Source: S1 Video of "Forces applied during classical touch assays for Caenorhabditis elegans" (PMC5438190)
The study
The authors examine the classical gentle touch assay, in which an experimenter touches a moving C. elegans with an eyebrow hair glued to a stick and watches for a reversal. They film touches at high speed and, separately, measure forces applied to a force-sensing cantilever and the stiffness of hairs.

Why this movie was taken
It is a representative example of 10 high-speed recordings of the assay. A freely moving worm on a bacterial lawn on agar is touched by hand with an eyebrow hair. Single greyscale view through a stereomicroscope, with no fluorescent marker; the hair is the thin dark line. Genotype and age are not stated for this movie. Recorded at 2500 frames per second (0.4 ms apart), exposure 390 µs, then cropped and contrast-rescaled. The file has 1001 frames but only about 334 distinct ones, so time per file frame is uncertain. No clock or scale bar. The caption links it to Fig 3A, which the legend calls a schematic, so the matching image panel is unsure.

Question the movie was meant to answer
How do the hair, the worm and the agar surface interact during a touch?

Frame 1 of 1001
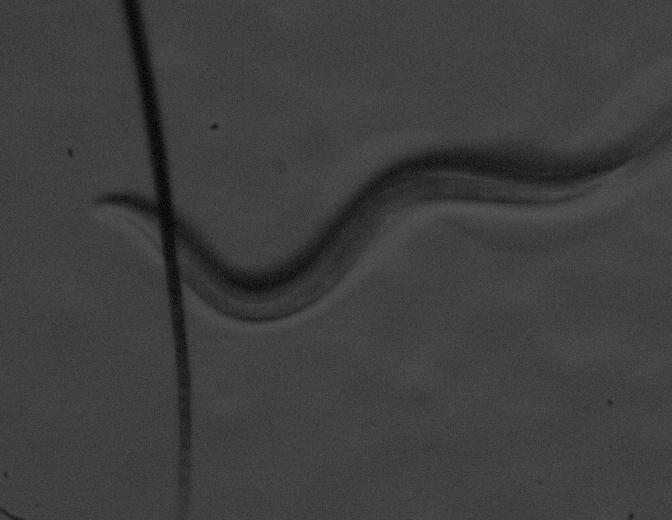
The animal is a C. elegans crawling on its side across a bacterial lawn, its body thrown into the sinusoidal wave that alternating dorsal and ventral muscle contraction produces. Internal pressure and a tough, elastic cuticle let that muscle bend the body, while a thin water film presses it onto the soft agar. From other work, gentle touch is sensed by six touch receptor neurons lying just under the cuticle: ALM and AVM cover the anterior, PLM and PVM the posterior. Local skin deformation opens their MEC-4-containing channels; anterior input then drives backward command interneurons such as AVA and AVD, producing a reversal, whereas posterior input favours forward movement. The touch tests how a hand-held hair's load is shared between hair, worm and agar.

Here the worm holds a deep bend behind its visible tapered end and a shallower opposite bend further along, a posture consistent with ordinary crawling. The hair already crosses just behind that end, probably the head given the assay, though no pharynx is resolvable to confirm it. The body outline shows no obvious dent or kink at the crossing, so the hair may be hovering or only lightly touching; this top view cannot separate the two.

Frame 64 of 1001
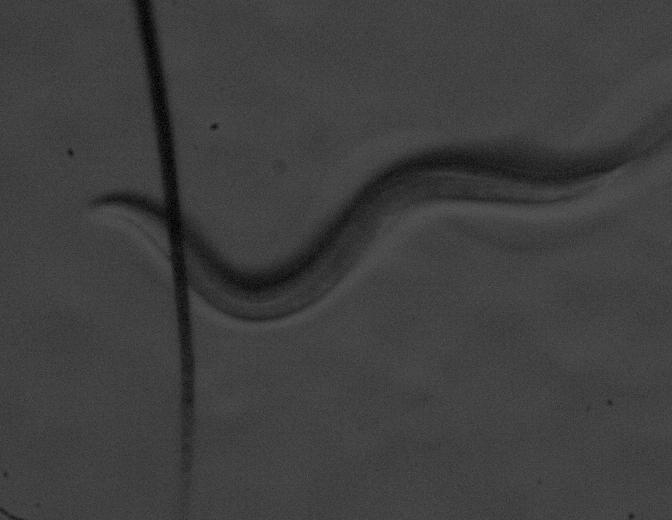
The worm is probably still creeping forward, with no sign yet of a touch response. Its tapered end advances slightly, by a small fraction of a body width, while the deep bend behind it stays fixed relative to the agar. That is how a crawling worm moves: the body slides along its own sinusoidal track, with the surface film and shallow groove resisting sideways slip. The leading tip strengthens the case that this end is the head.

The hair meanwhile drifts backward along the anterior body, opposite to the tip's advance, so the experimenter's hand must be contributing. The skin is neither dragged along nor visibly indented at the crossing, which suggests the hair is hovering or sliding with little load, perhaps on a lubricating water film. If so, ALM and AVM may be receiving little or no stimulus. The absence of a reversal cannot test this, since only milliseconds to tens of milliseconds have probably elapsed, too short for an obvious behavioural response.

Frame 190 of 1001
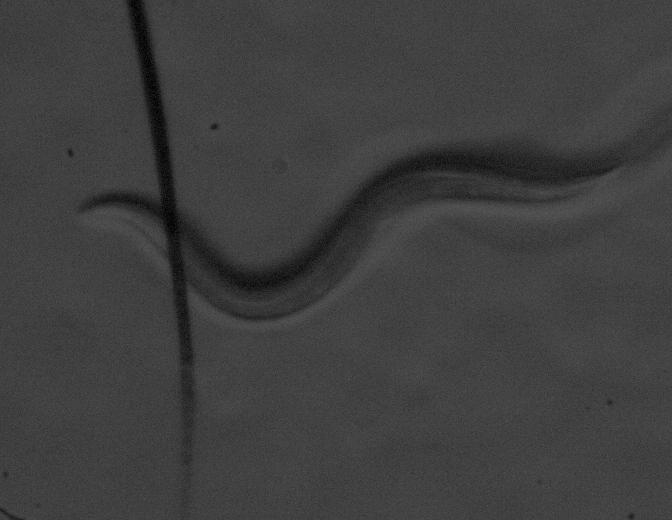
The worm is still crawling forward, and its head is bending more tightly as it advances. Markings inside the trunk slide headward along the body's own curve by roughly a tenth of a body width, while the deep bend stays put on the agar, so the body is following its track. The tip moves ahead by about a fifth of a body width and curls further toward the inside of the head arch. Head and neck muscles on that inner side are probably shortening to start the next body wave.

The hair has reversed its earlier drift: its hand-held side swings slightly toward the head, yet its far part barely moves. Beyond the worm, the boundary where the hair turns from uniformly dark to pale and speckled creeps toward the neck by more than half a body width, although marks on the hair itself move much less. It is therefore not part of the hair. It is probably the edge of the water film, which would mean that more of the hair is lying in the wet surface and that the surface carries some of its load.

The skin still shows no clear dent or drag at the crossing. Steady advance gives no evidence that ALM and AVM have triggered backward command, though a light touch within the response delay would look the same.

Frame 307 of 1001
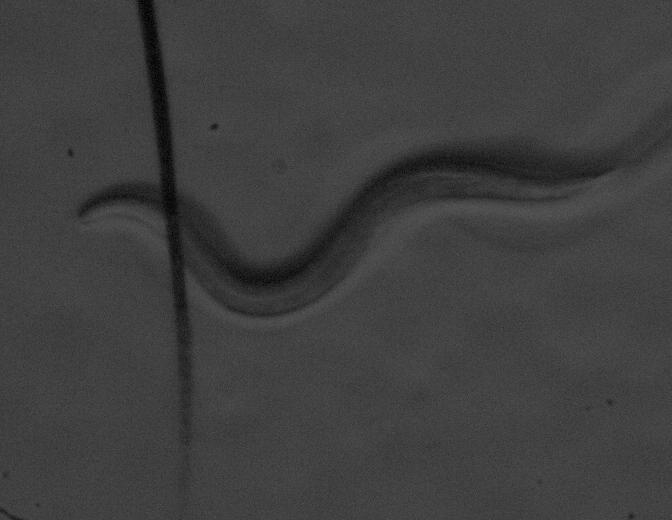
The worm is still moving forward, haltingly, and the first credible sign of mechanical loading appears at the neck. Trunk markings pause near the start of the interval and then slide headward again, about a tenth of a body width overall, while the tip curls inward and gains little ground. In the second half the arch rises and the neck under the hair shifts sideways, toward the hand, by about a fifth of a body width. The nearby trough of the deep bend moves only slightly tailward. This sideways slip departs from clean sliding along the track.

The hair's hand-held side swings tailward as its far part moves slightly headward, so it pivots near the worm. Marks on the hair also slide toward the hand by about a third of a body width, the same direction as the neck's shift, so the hair is probably starting to drag the neck. The boundary that may be the edge of the water film keeps approaching the worm. Shading along the neck broadens, as it might if the hair tilted the body or deformed the agar beneath.

Head and neck muscle contraction could also move the neck, and no sharp dent separates these explanations. If load is reaching the skin, ALM and AVM channels may be opening, but the worm is not retreating.

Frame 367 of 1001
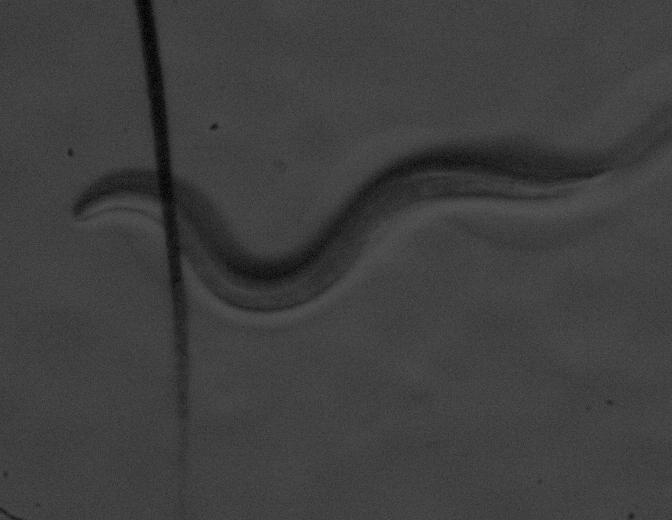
The neck is now being pulled sideways, which strengthens the case for mechanical loading. The head arch shifts by about a quarter of a body width toward the hair's hand-held side, the deep bend behind it by only about a tenth, and the next bend tailward hardly at all, while marks on the agar stay put. A head bend driven by muscle alone should leave the deep bend seated in its groove. The trunk probably flexes like an elastic beam, loaded near the hair and held by film and agar behind.

Marks on the hair slide toward the hand by close to half a body width, in the same direction as the neck, so friction or capillarity along the hair is a good candidate for the pull. Trunk markings also slide headward faster than before. The hair may be drawing the body forward along its track as it pulls the neck aside, though crawling contributes.

The shading across the neck broadens further, consistent with the body tilting or sinking. The skin shows no sharp dent, so the load may be spread through cuticle, internal pressure and soft agar. Such strain could open channels in ALM and AVM, but the worm has not begun to reverse.

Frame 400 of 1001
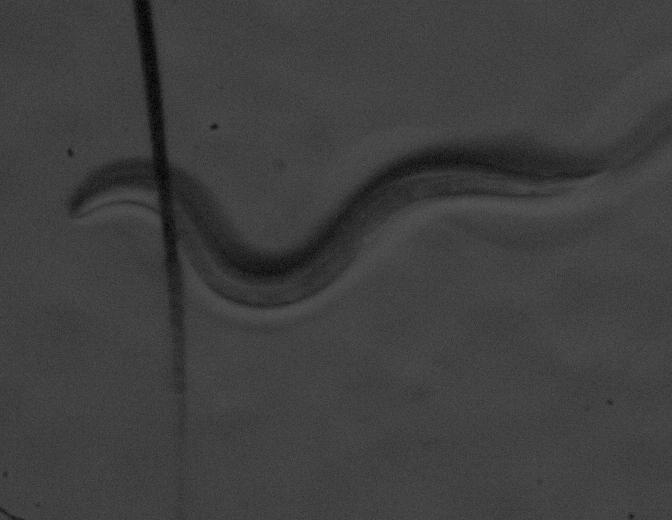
The hair is dragging the neck sideways as it slides toward the hand. Marks on the hair move along its length by about 0.4 of a body width in this short interval, the fastest slide so far, and the head arch follows in the same direction by about a fifth. The deep bend moves much less and the next bend barely moves, the same gradient as before: the body probably flexes as a pressurised beam sheathed in elastic cuticle, with its rear held by water film and agar.

Trunk markings slide headward along the body at their highest rate yet. Because this surge coincides with the hair's fastest slide, the pull on the neck is probably drawing the trunk along its groove, on top of crawling. The tip moves ahead with it.

The neck's broadening shading fits tilting or sinking of the body, but no sharp dent appears. ALM and AVM could be strained by this. Motion is still forward, so backward command has no visible output yet.

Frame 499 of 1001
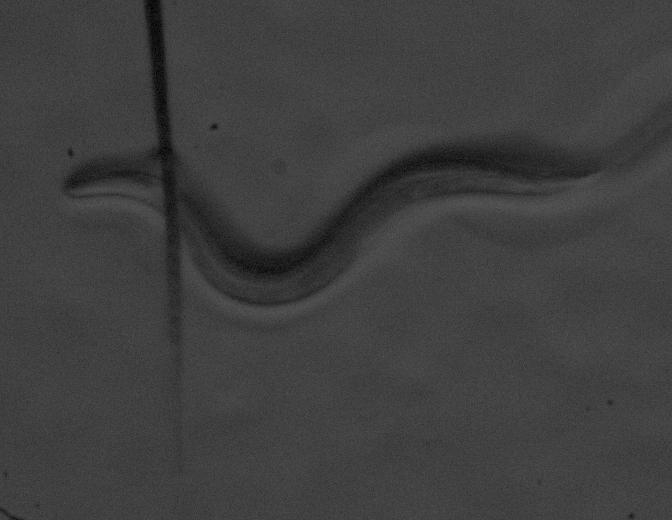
The worm's forward motion has stopped while a dark bridge joins its neck to the hair. Trunk markings finish their headward surge early in the interval and then hold still. The neck's sideways shift slows too, even though the hair keeps sliding toward the hand by most of a body width. The worm may be held by balanced loads, or its forward drive may be fading; this view cannot tell which.

A dark, pointed peak grows where the neck's outer edge meets the hair, with the outline sagging on either side. It travels much more slowly than the marks on the hair, so the hair is slipping through it and it is anchored to the neck. The boundary approaching from the far side reaches the neck's inner edge in the same interval. A wet meniscus between hair and cuticle explains both best, though deformed skin or light bent by an agar dimple is not excluded. Hair and worm are now mechanically coupled.

The head arch flattens as the tip swings about a third of a body width toward the hair's hand-held side, undoing its earlier curl, while the deep bend barely moves. At this speed, passive bending or tilting about the loaded neck is more likely than a new muscle-driven swing, though muscle relaxation could contribute. Local strain makes opening of MEC-4 channels in ALM and AVM more plausible, but the trunk is not yet retreating.

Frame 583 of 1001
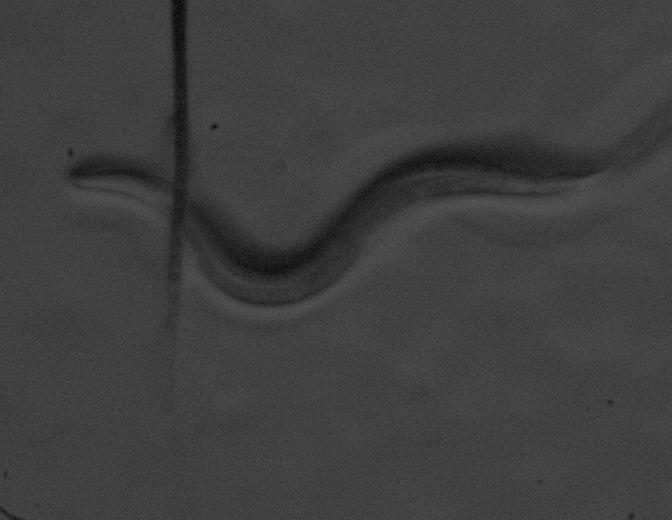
The trunk has begun to slide backward. Markings inside the body well behind the hair move tailward along its curve by about a tenth of a body width, reversing the earlier forward slide, and the head tip draws back slightly. The bends keep their places on the agar, as they should when a worm retraces its own track. This may be recoil of a body that the hair had pulled forward, or the first output of backward command; so far its size fits either.

The dark peak leaves the neck and travels along the hair toward the hand, shrinking. It speeds up until it moves about as fast as the hair, which fits a capillary meniscus breaking from the worm and being carried away as liquid on the shaft. Such a peak is weaker evidence of skin strain than a true dent.

The hair's hand-held side sweeps tailward by nearly half a body width while its far part goes slightly headward, and a bow appears where it crosses the neck. This alone does not prove a bending load, because the stretch of hair now over the neck was already bowed at the start, when it lay well beyond the worm. Its straighter form in between could reflect either load or rotation. The head keeps swinging toward the hand side, probably by rotation about the neck, while the deep bend holds its shape.

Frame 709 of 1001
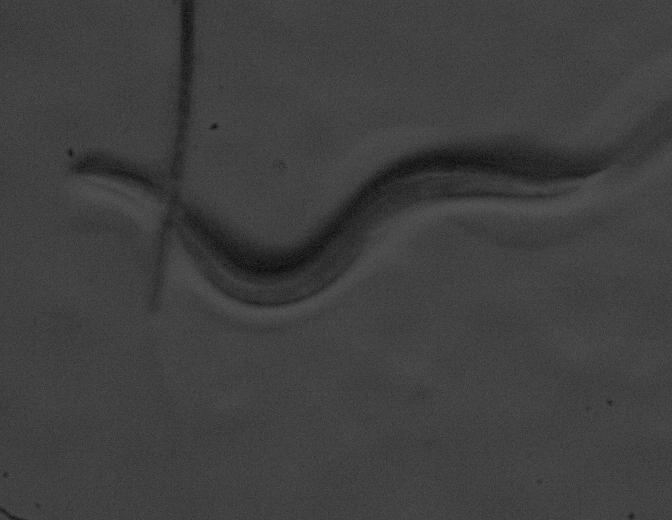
The worm keeps sliding backward, slowly, as the neck settles away from the hand. Trunk markings move tailward by about another tenth of a body width. The neck just behind the hair moves back by about a quarter of a body width and the part toward the head by less, while the head tip keeps swinging toward the hand side, so the head pivots about a point between tip and hair. The neck may be recoiling elastically as the sideways pull eases, but head-muscle bending or a push from the hair could do the same.

The hair's true end is now visible and retreats toward the hand by nearly two body widths, at the same pace as marks along the shaft, so the hair is being drawn lengthwise across the worm. The shaft over the neck is thinner and paler, which fits the hair's tapering end arriving, lifting, or both.

A faint line appears on the agar along the path of the retreating end and stays in place after the hair has gone. It is probably a shallow furrow or a disturbed band of film and bacteria, and it is direct evidence that the hair touched the wet surface beyond the worm and left part of its effect there.

Retreat of the trunk is slight and steady here, so recoil remains possible alongside an early reversal. Whether ALM and AVM fired is unknown.

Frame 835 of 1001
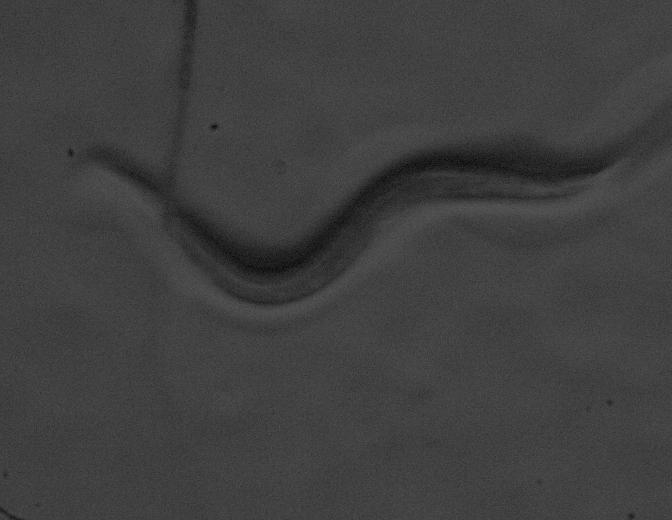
The worm is now reversing visibly while the hair leaves its neck. Trunk markings slide tailward along the body by about a fifth of a body width, roughly twice as far as in the previous interval of the same length. The head tip pulls tailward by a similar or slightly smaller amount. The bends stay in place, so the body is retracing its track as a backward-crawling worm does. Retreat that speeds up as the hair's grip weakens is hard to explain by elastic recoil alone, so muscle-driven backward movement is more likely. Anterior touch through ALM and AVM is the obvious candidate trigger, but nothing here reports their activity.

The hair's end retreats by about one and a half body widths until it lies at or near the neck. The neck hardly follows, so friction and capillary pull are probably weak by now. The line left on the agar persists where the hair used to lie.

The head swings further toward the hand's side and comes nearly into line with the neck. Its contrast and inner detail fade while the trunk and agar marks stay as clear as before, so the change belongs to the head, which has probably tilted, lifted or sunk rather than the whole view losing focus.

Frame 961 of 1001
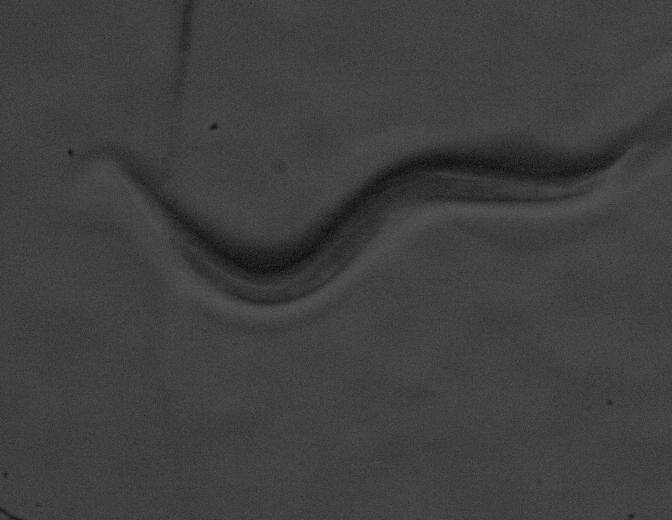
The worm continues to reverse as the hair slips off its neck. Trunk markings slide tailward by about another fifth of a body width and now return roughly to where they lay at the start of the recording, cancelling the whole forward advance. Because the slide has kept going after the hair's end reached the neck and let go, it is probably powered by the worm's own muscles and not by the hair.

The hair's visible end withdraws from the neck and fades until a narrow gap opens, though its faint, tapering end hides exactly when contact breaks. The interrupted neck outline becomes a smooth edge and settles away from the hand by about a tenth of a body width, with no lasting dent. That fits elastic recovery of a pressurised body in its cuticle once friction and capillary pull end.

The head bends again in its original direction, and its crest becomes sharper. Renewed head-muscle contraction or release from the hair's load could each re-form the arch. The head's contrast keeps falling while the trunk's does not, so it is probably tilted or out of the trunk's plane.

The bends hold their positions, as expected when backward crawling retraces the track. The timing allows a touch-evoked command through ALM and AVM, but no neural signal is shown.

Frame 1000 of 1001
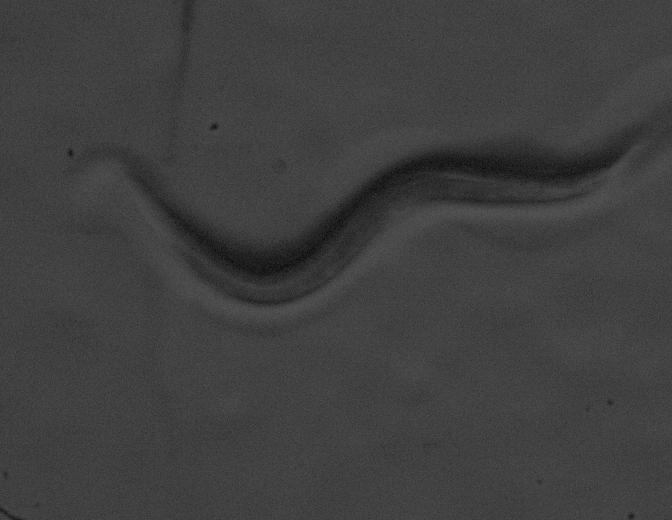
The worm is still sliding backward when the recording ends. Trunk markings continue tailward by a few hundredths of a body width in these last frames, at a slow but steady pace, while marks on the agar do not move. The head keeps its arch and the neck stays smooth with no lasting dent, so the touch left no visible deformation of the pressurised body and its elastic cuticle. The hair's faint end recedes slightly further, widening the gap, and the line it left on the agar remains.

Taken together, neck, hair and wet surface moved together, so the hair's load was probably shared among them rather than delivered wholly to the skin. The worm advanced, stopped while the hair was coupled to its neck, then retreated over its own track. That is the behaviour a reversal to anterior touch should show at its start.

If successive file frames are 0.4 ms apart, the retreat began about 0.1 s after the neck first shifted and became faster about 0.2 s after it. In other work, the reversal response to optogenetic drive of anterior touch neurons peaks with a delay near 0.2 s (PMC6435754). The match makes a touch-evoked reversal plausible, with the early part perhaps elastic recoil. Without a neural signal or an untouched control, this movie cannot show that ALM and AVM caused it.

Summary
A crawling C. elegans bends its pressurised body with muscle and slides along a groove held by water film and soft agar. Touch neurons (known from other work) sense skin strain and can trigger reversal. The recording spans about 0.4 s if successive file frames are 0.4 ms apart; the sampled frames show no repeats, but the true spacing is not confirmed.

Frames 1–190: the worm crept forward, its head arch tightening, with no visible response to the hair crossing its neck. Frames 190–400: the hair slid toward the hand, the neck shifted the same way, and the trunk was drawn forward faster. Frames 400–499: forward motion stopped while a dark peak, probably a meniscus, joined hair and neck. Frames 499–709: the peak left the neck, the hair was drawn lengthwise across the worm, and the trunk began a slow backward slide. Frames 709–1000: the backward slide sped up and continued after the hair slipped off. In all, trunk markings moved forward by a little over half a body width and then back by about the same. The bends stayed in place, so the worm retraced its track: a reversal had begun.

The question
The movie answers this partly. It shows mechanical coupling: the neck follows the hair with a smaller shift of the deep bend and almost none of the next bend (frames 250–499), a dark peak joins hair and neck (499), and the neck settles as the hair withdraws (709–961). The worm therefore behaves as a flexible beam held by a wet surface, and the hair drags as well as presses, sliding by several body widths across the neck. The agar surface is touched too: a faint line remains where the hair's end passed (from about frame 650 to the end). The hair's bow at the neck is not proof of force, because that stretch was already curved at the start. A top view cannot measure depth, force or load sharing, and the moment of contact is unclear. It cannot show whether ALM or AVM fired.

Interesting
1. The neck's dark peak let the hair slide through it, then broke away and travelled with the hair. This could be a capillary bridge, making surface tension part of the stimulus. Confidence is moderate; refraction is an alternative. Side-view filming on drier and wetter agar, with force measurement, would test it.

2. The backward slide began slowly while the hair was still on the neck and sped up as it left. The early part may be elastic recoil from the hair's pull, and the later part muscle-driven reversal. The slide is clear, its cause uncertain. Touching paralysed worms and mec-4 mutants would separate mechanics from touch sensing.

3. The head ended nearly a body width toward the hand from its start, and the deep bend about a third of a body width, without returning. The head alone also lost contrast while the trunk stayed clear, so it probably tilted or left the trunk's plane. The film may hold a displaced body in place, prolonging strain after release. The offset is clear, its cause uncertain, since crawling contributes. Two-angle filming with muscle and touch-neuron calcium imaging would test this.

